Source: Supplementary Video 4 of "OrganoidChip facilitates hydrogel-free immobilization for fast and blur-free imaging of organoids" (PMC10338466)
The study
The authors built a hydrogel-free chip with six parallel trapping areas, each a staging chamber (430 µm wide) followed by a lower, wider immobilization chamber (650 µm) that opens into a narrow channel. They load cardiac and intestinal organoids and compare imaging and doxorubicin responses on and off the chip.

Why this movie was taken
It is the fluorescence counterpart of a brightfield video of a spontaneously contracting cardiac organoid in a trapping area, for comparison with organoids filmed free in ordinary culture dishes. The organoid is made of cardiomyocytes derived from human induced pluripotent stem cells expressing the calcium sensor GCaMP2 (grey, brighter when calcium rises). Single widefield view. Calcium movies in the paper were taken at 100 frames per second for 10 s with a 10× objective; this matches the 1000 frames here, but the video's own timing is not stated and only about half the frames are distinct. No scale bar or clock. Any drug treatment of this organoid is not stated.

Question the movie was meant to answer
How do the calcium signal, shape and position of a beating cardiac organoid behave over time in the trapping area?

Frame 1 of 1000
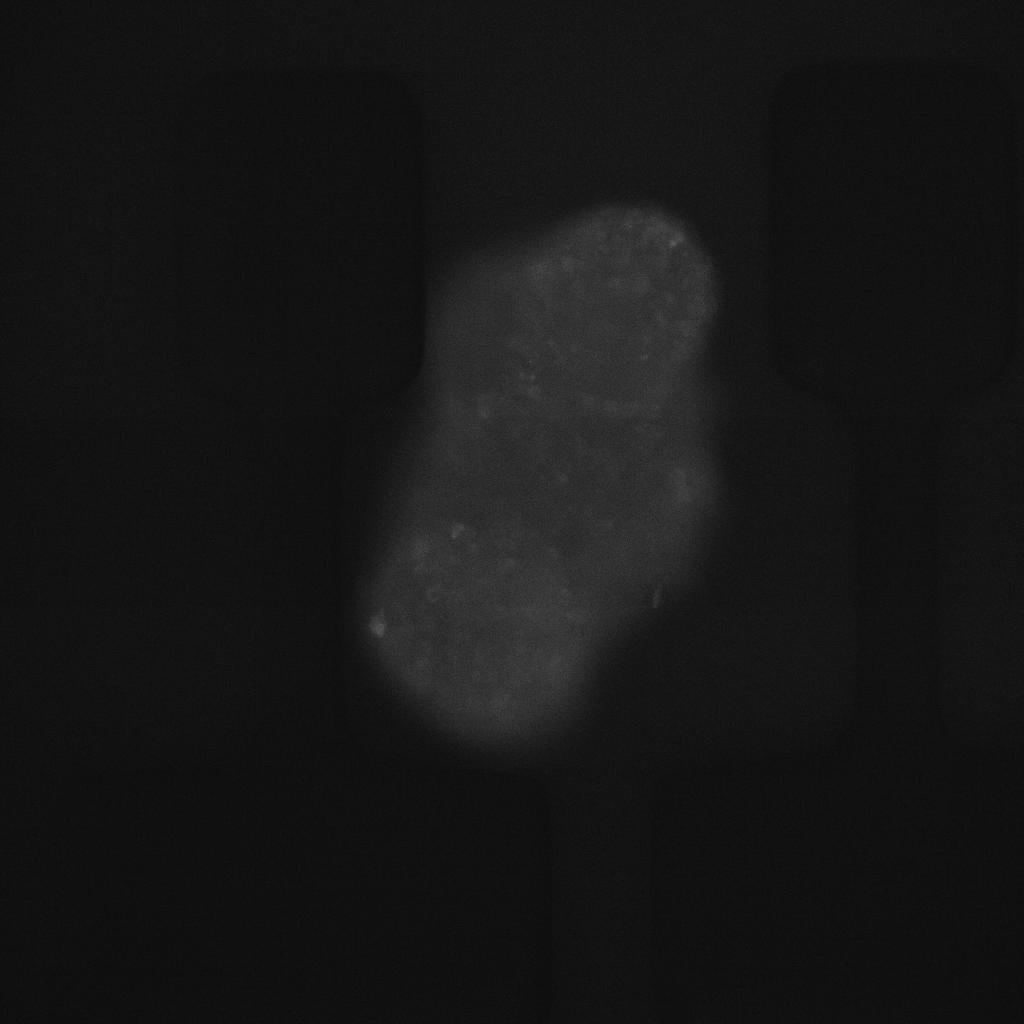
This cardiac organoid is a solid mass of human iPSC-derived cardiomyocytes that paces itself. In such tissue, pacemaker-like cells depolarize spontaneously and gap junctions carry the action potential to their neighbours. In each cell, calcium enters through L-type channels and triggers further release from the sarcoplasmic reticulum, and the myofilaments shorten. SERCA and the sodium-calcium exchanger then clear the calcium and the cell relaxes. GCaMP2 brightens when calcium binds its calmodulin domain, so it reports this cycle with some lag. The movie asks whether the cells fire together, how regularly they do so, and whether the trapped organoid deforms or drifts as it beats.

The organoid now looks to be at rest between beats: GCaMP2 is dim and nearly even throughout, with no bright region or wavefront. One frame cannot prove this, because the baseline is unknown. The tissue is elongated and lobed, possibly from fused aggregates, and roughly 700 µm long if scaled to the chamber widths. It spans both chambers, with its upper lobe in the staging chamber, one flank against the wall there, and its lower lobe near the narrow channel. The few bright specks are probably dying or strongly expressing cells; staying constant through a beat would argue against active calcium signalling in them.

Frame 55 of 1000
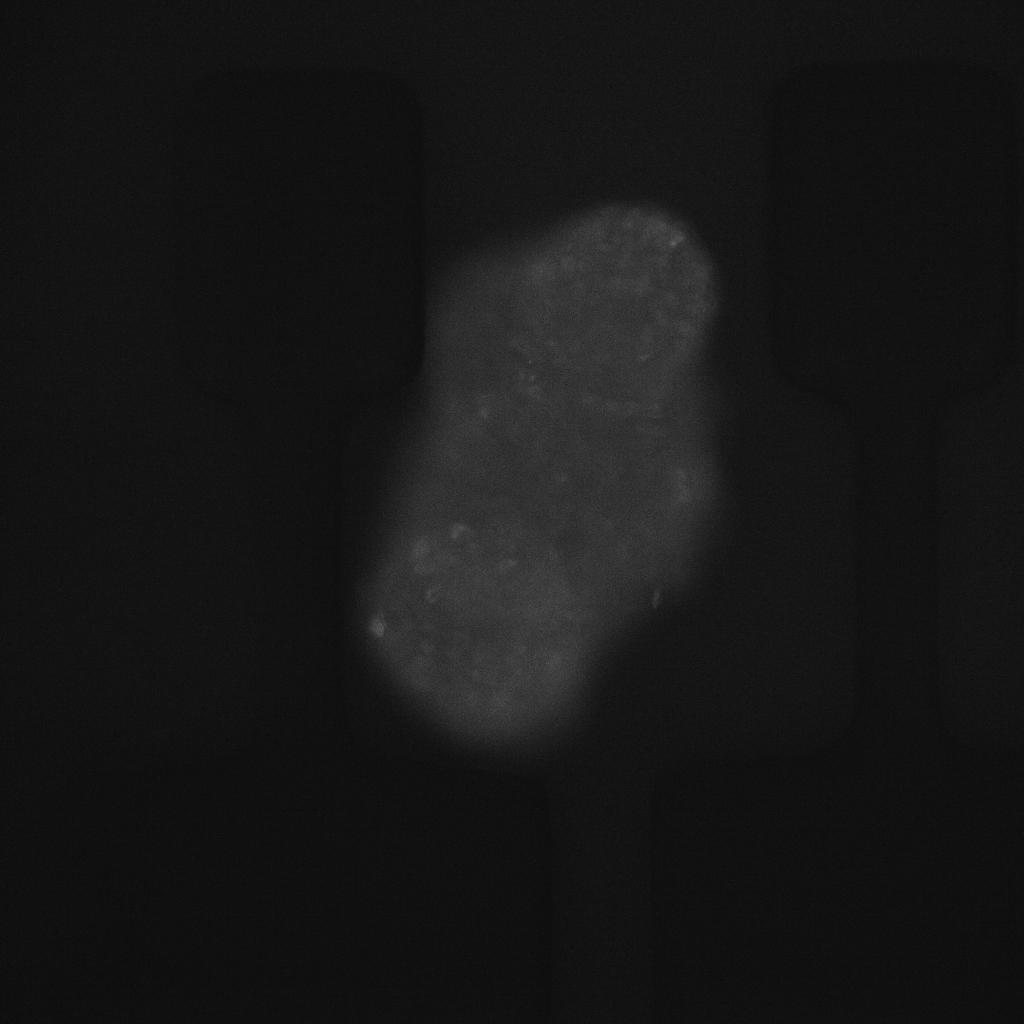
The organoid stays mechanically quiet over this interval, which fits diastole, and no beat occurs. GCaMP2 remains dim in all lobes with no travelling front, and the outline and bright specks hold their positions against the chamber walls. The rest is not perfectly flat, however. In the lower lobe and the adjoining waist the signal creeps up by about 3 to 5 per cent, faster toward the end of the interval, while the upper lobe and opposite flank rise by only 1 to 2 per cent.

If the movie plays at the paper's 100 frames per second, this is about half a second of rest. Calcium transients in iPSC-derived cardiomyocytes usually last several hundred milliseconds, so a tissue-wide beat was not missed, and a signal that rises rather than fades is not the tail of one. The creep probably reflects calcium entering or leaking from the sarcoplasmic reticulum as pacemaker-like cells drift toward threshold; in other work, beating of such cells depends on local calcium releases coupled to membrane currents (PMC13466060). That would make the lower lobe and waist a candidate pacemaker region, although a slight change of focus could add to so small a rise. The specks have not yet been tested against a beat.

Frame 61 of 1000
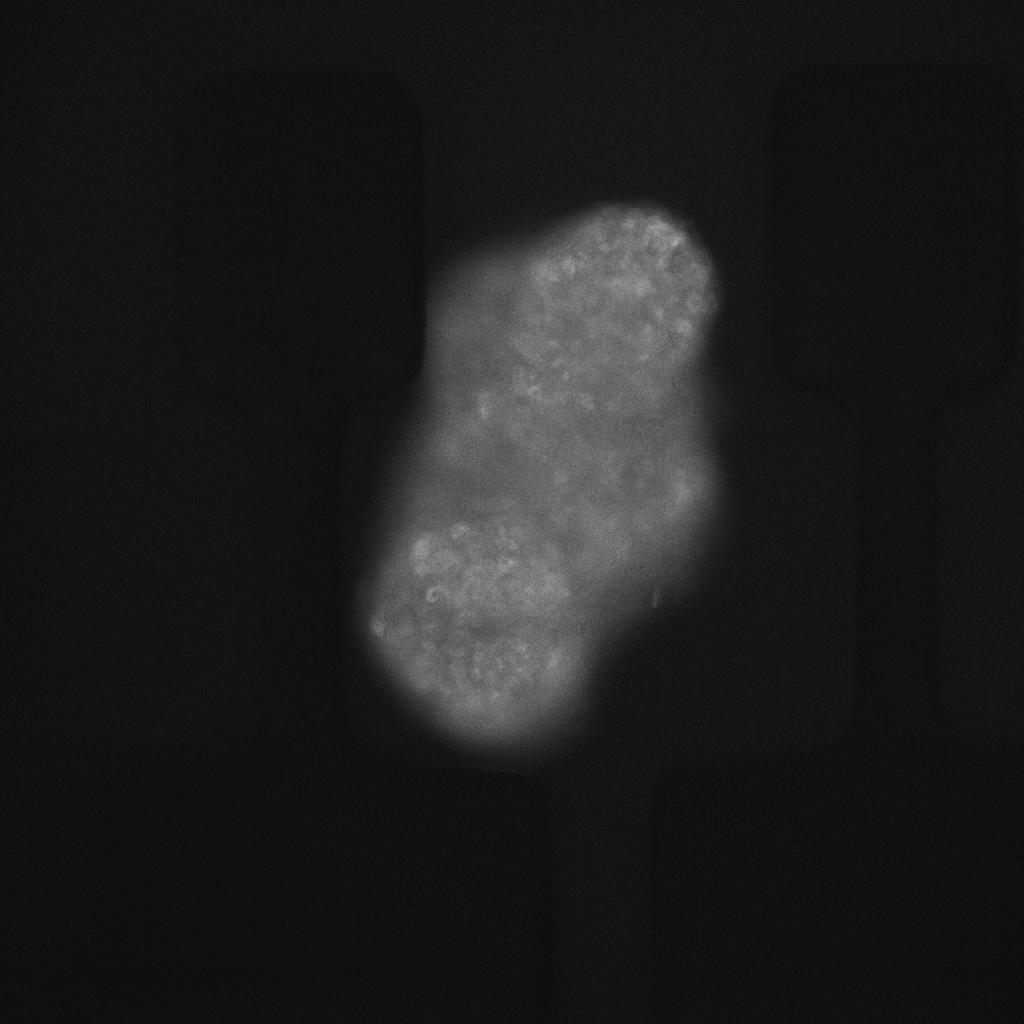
The organoid fires its first beat of the movie: cardiomyocytes in both lobes raise cytosolic calcium together, and GCaMP2 brightens throughout the tissue within about six frames, roughly 60 ms at the paper's frame rate. This confirms that the earlier dim state was diastole. All regions brighten in the first step to within about one frame of each other, with no travelling front. Conduction through iPSC-derived cardiomyocyte layers runs at about 9 to 11 cm/s (PMC7844414), which would cross this tissue in about a frame. The lobes are therefore probably electrically coupled, but the upstroke cannot locate the pacemaker; only the slow diastolic creep in the lower lobe and waist hints at one. The steep rise fits L-type entry triggering sarcoplasmic reticulum release.

Many individual cells now stand out, including several earlier specks, which therefore respond to the beat. The speck on the lower lobe's flank and the sliver at the opposite margin hardly change against their surroundings, so they are probably dead cells or debris. Cells of the lower lobe have shifted only 1 to 2 µm toward the waist and the upper lobe not at all, as expected if shortening lags the calcium rise.

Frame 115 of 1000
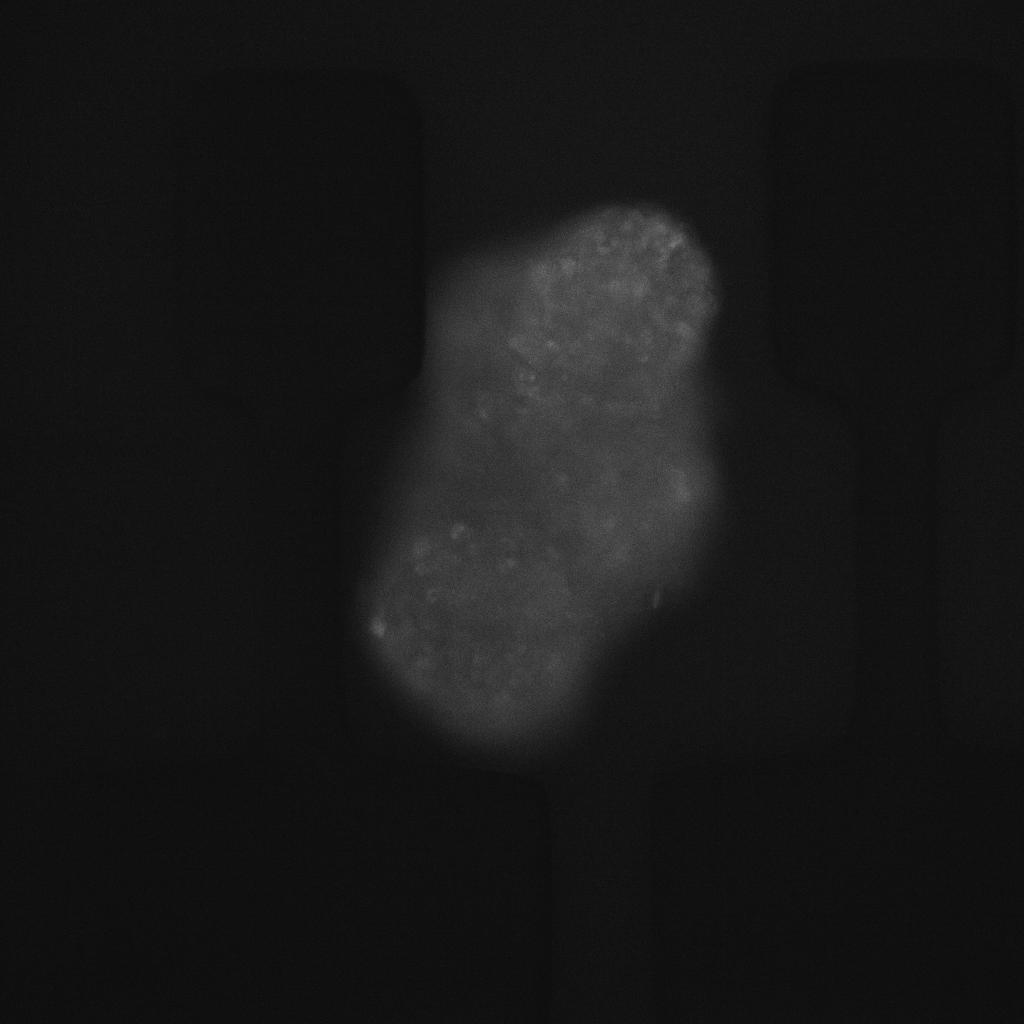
The organoid completes most of its first calcium transient and contracts, but its regions do not follow the same time course. The lower lobe peaks near frame 67 and is clearly fading by frame 79, while the upper lobe and middle flank peak near frame 77 and stay high to about frame 88 before falling. By frame 115 the lower lobe has lost over 90 per cent of its rise, but the upper lobe and flank still hold about a fifth of theirs.

Once under way, the late fall is about equally fast everywhere: each region needs about 20 frames to drop from half to a tenth of its rise. The regions therefore differ mainly in how long calcium stays high, probably because action potentials or calcium release last longer in the upper lobe and flank. Slow dimming of GCaMP2, whose signal in neurons fades about half as fast as calcium itself (PMC2262942), could hide differences in removal by SERCA and the sodium-calcium exchanger.

Shortening follows calcium. Cells of the lower lobe move about 4 µm toward the waist by frame 81, and cells of the upper lobe about 6 µm the opposite way by about frame 89, so the organoid shortens by roughly 1 to 2 per cent of its length. At frame 115 the lower lobe is back and the upper lobe is still returning. The lower-flank speck rides along without a flare of its own.

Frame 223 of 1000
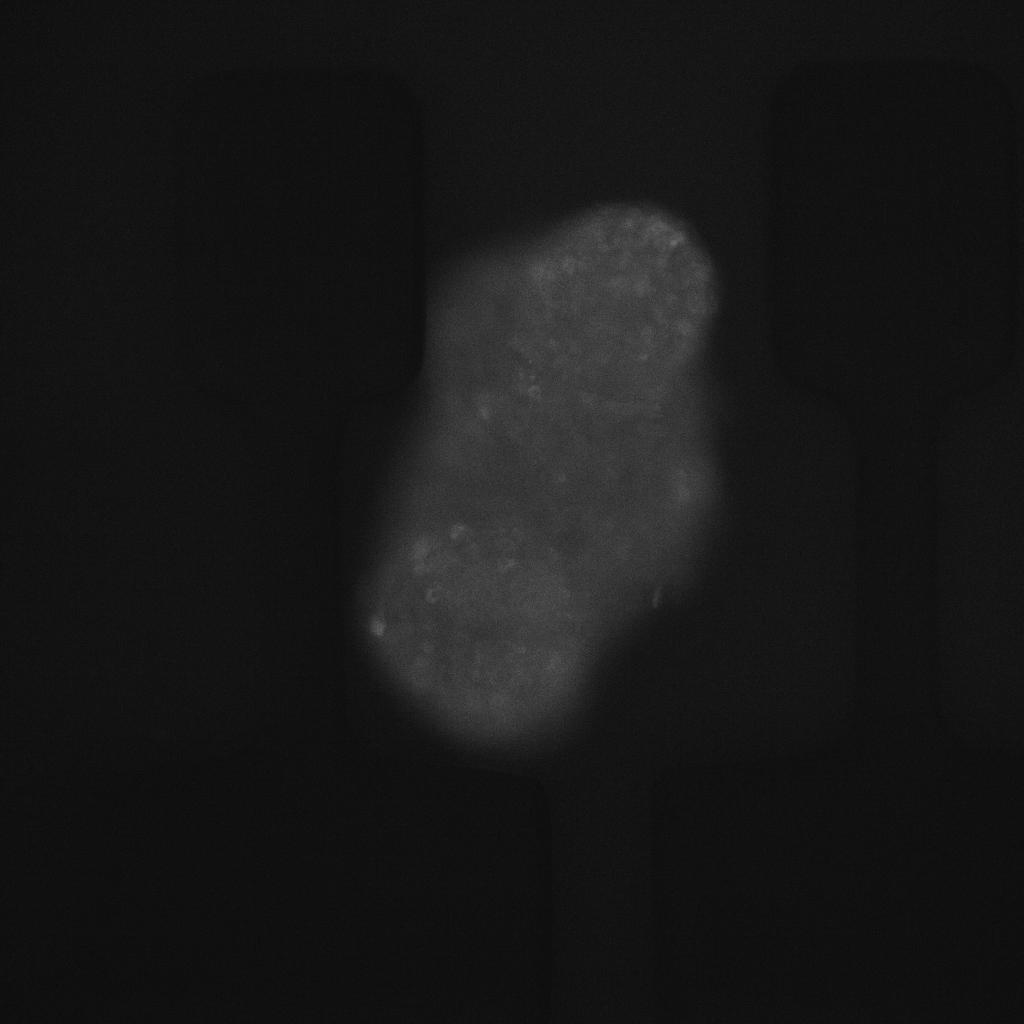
The organoid finishes relaxing, rests, and then starts a second beat. The upper lobe and flank lose the last of their calcium and their cells return to resting positions, and GCaMP2 is even and dim by about frame 133. It then rises across the tissue by frame 223, with individual cells reappearing in the upper and lower lobes together.

The upstrokes are about 166 frames apart, roughly 1.7 s or 36 beats per minute at the paper's frame rate, plausible for spontaneously beating iPSC-derived cardiomyocytes. One interval cannot establish regularity. Diastole shows no extra tissue-wide release, but the lower lobe and waist again creep up by about 3 per cent before the upstroke while the upper lobe and flank stay almost flat. This repeat supports slow late-diastolic calcium entry or release near the pacemaker cells, though it does not prove where they are. Both lobes joining again within about a frame favours electrical coupling over chance coincidence.

The outline and landmarks return to within a fraction of a micrometre of where they began, so the contraction left no lasting displacement. The lower-flank speck again barely changes against its surroundings.

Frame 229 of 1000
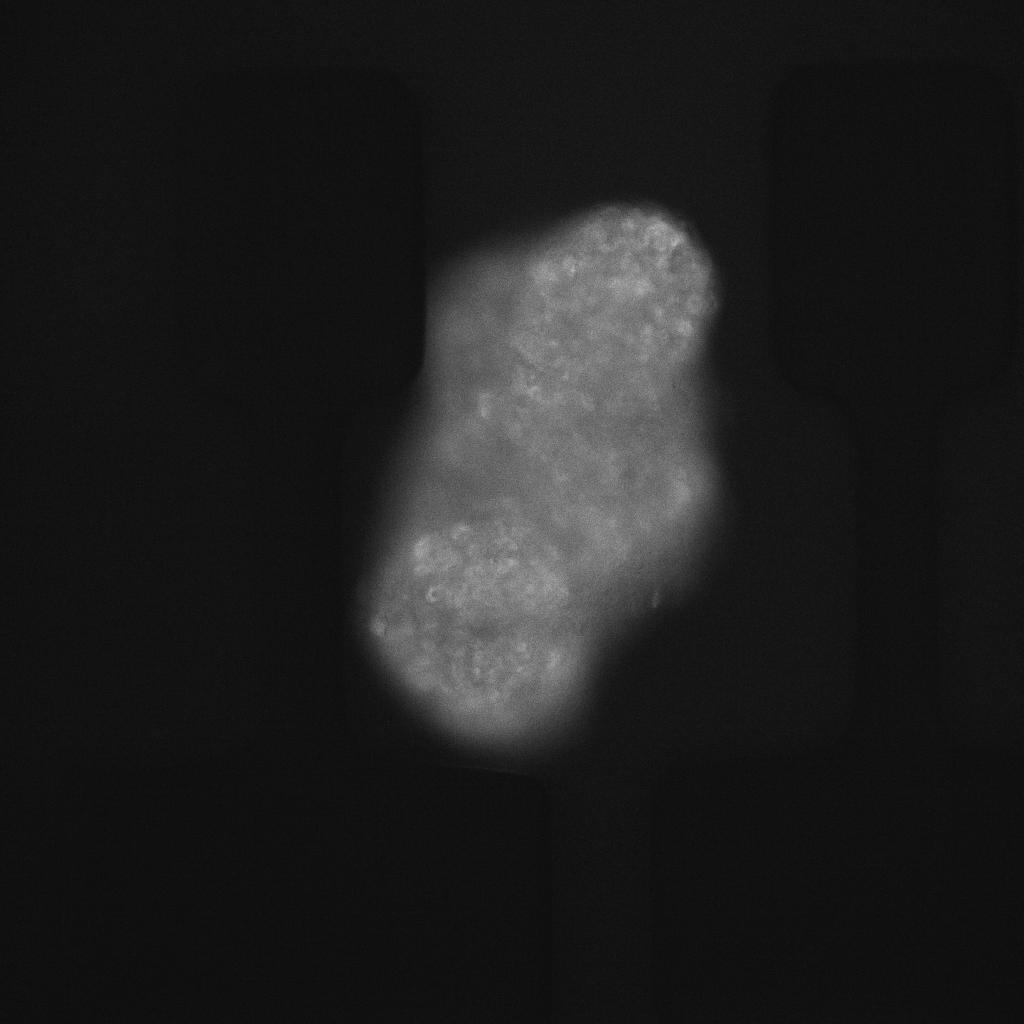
The organoid drives the upstroke of its second beat: cardiomyocytes throughout the tissue load their cytosol with calcium, and GCaMP2 brightens at every step to frame 229 without a clear plateau. Both lobes and the middle flank climb together with no travelling front, as in the first beat, so finer sampling still identifies no leading site. This repeat supports electrical coupling, with excitation probably crossing the tissue faster than these frames resolve. The continued climb over about 60 ms at the paper's frame rate probably combines sarcoplasmic reticulum release with slow sensor binding, so it does not measure conduction.

Cells in both lobes stand out as a bright mosaic, some as rings with darker centres, probably because the sensor is largely excluded from nuclei. The lower-flank speck fades into its brightening surroundings without flaring, again fitting debris or a dead cell.

Shortening is only beginning. Cells of the lower lobe have moved about 2 µm toward the waist, while the upper lobe has not yet moved, so the lower lobe starts to pull first although calcium rises in both.

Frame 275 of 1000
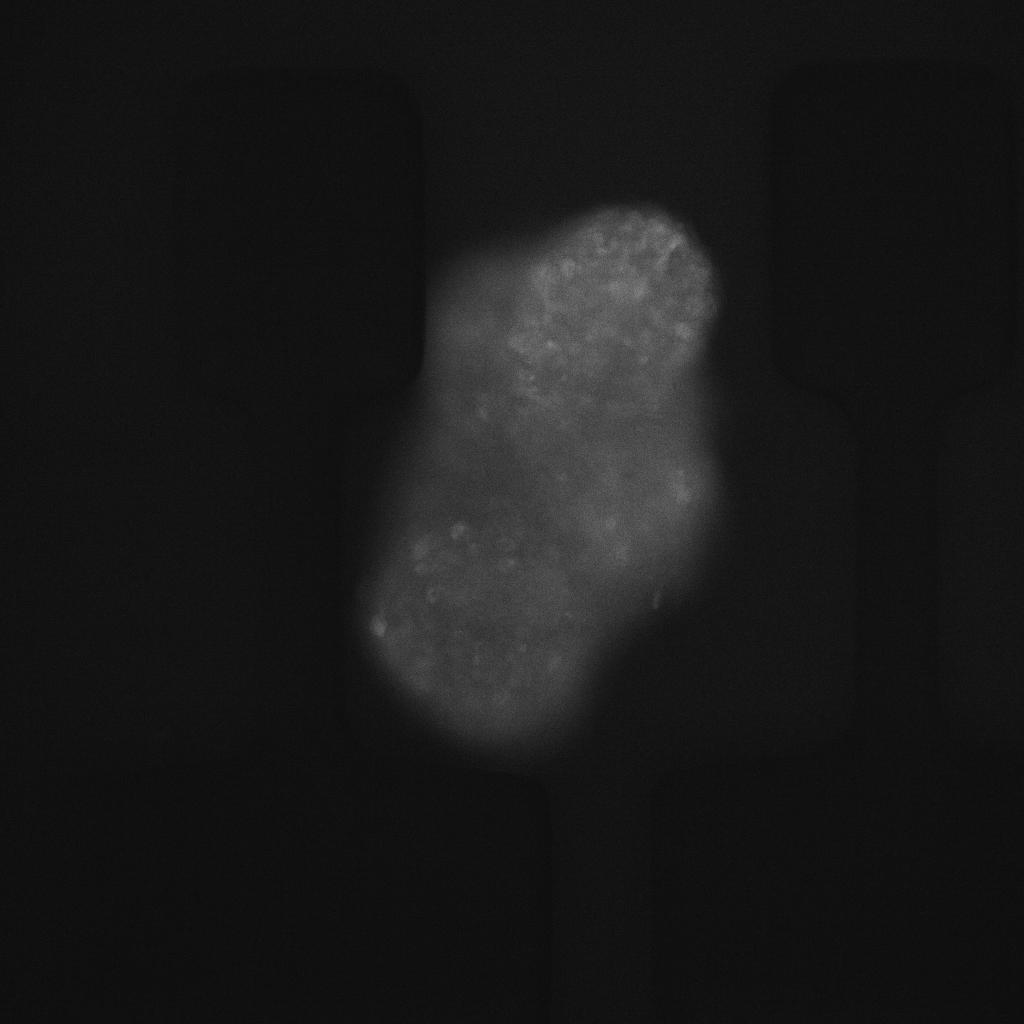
The organoid passes the peak of its second beat, contracts, and relaxes, with its regions in the same order as before. The lower lobe's GCaMP2 signal crests near frame 233 and is falling by frame 244, while the upper lobe and middle flank peak near frame 244, stay bright to about frame 254, then fall. At frame 275 the lower lobe is close to its resting level, but the upper lobe still holds about a third of its rise.

This repeat makes the difference a stable property of the tissue. All regions began rising together, so delayed conduction looks unlikely, and their late declines again run at about the same rate, so slower removal by SERCA and the exchanger is not needed. The upper lobe and flank probably have longer action potentials or longer release; calcium alone cannot separate these. The fairly distinct border with the lower lobe could mark fused aggregates of differing maturity.

Movement follows the same order. The lower lobe's cells reach their furthest point, about 4 µm toward the waist, near frame 245, and the upper lobe's, about 6 µm, near frame 257. At frame 275 the upper lobe is still shortened. The lower-flank speck re-emerges as its neighbours dim, still without a transient of its own.

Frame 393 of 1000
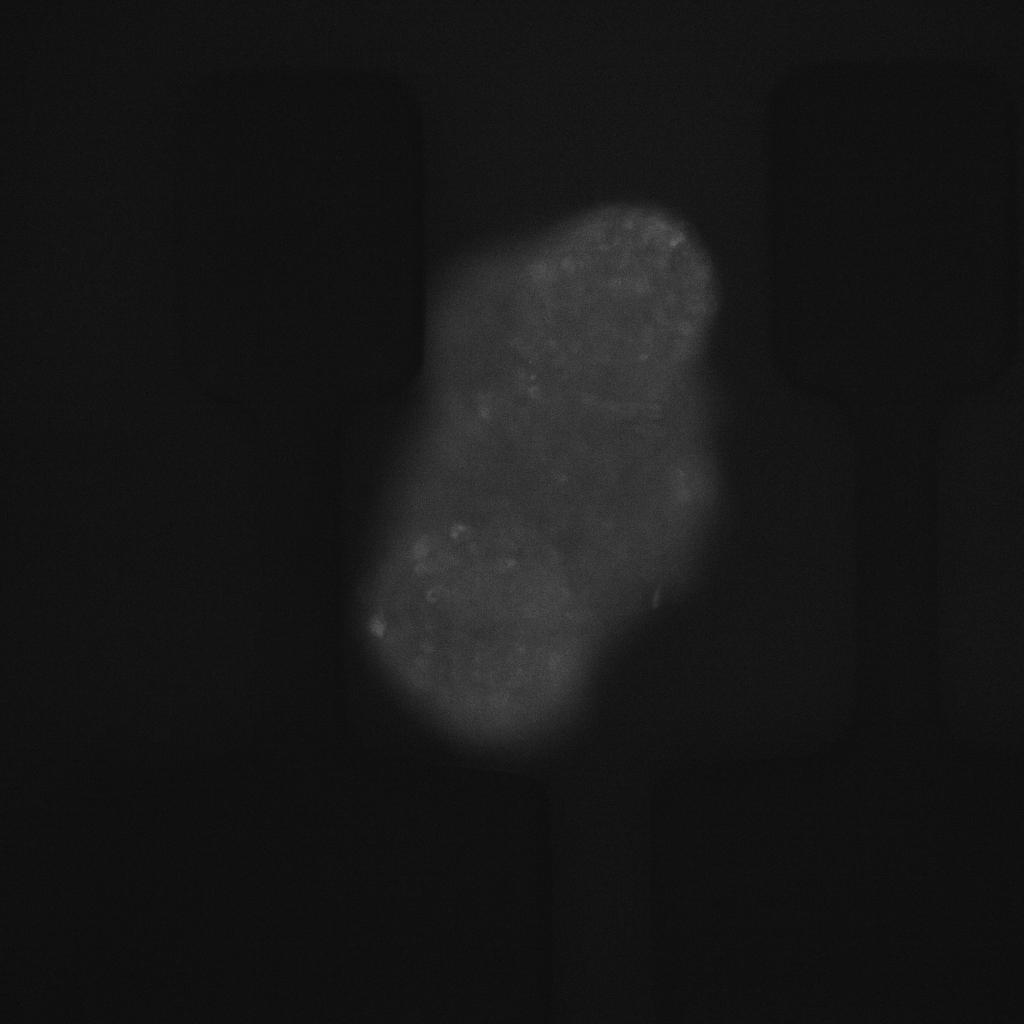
The organoid finishes clearing the calcium of its second beat, lengthens back to its resting shape, rests, and probably begins a third beat. The upper lobe and middle flank lose most of their remaining GCaMP2 signal by frame 295, when the upper lobe's cells are within about 1 µm of rest, and the tissue is dim and nearly even from about frame 314 to 373. The lower lobe and waist then creep up slightly, as in the earlier rests. At frame 393 the signal is modestly higher in both lobes, more than it varied during the rest, as expected early in an upstroke.

If so, the second interval is about 170 frames, close to the first at about 166 (both roughly 1.7 s at the paper's rate). Two similar intervals suggest steady pacing, probably a stable pacemaker site whose cells depolarize to threshold at a nearly constant rate. The even resting signal also suggests that the regions with longer transients fully clear their calcium before the next beat, so it does not visibly build up.

The outline and landmarks sit where they did after the first beat, so the organoid is not drifting, and the lower-flank speck remains steady.

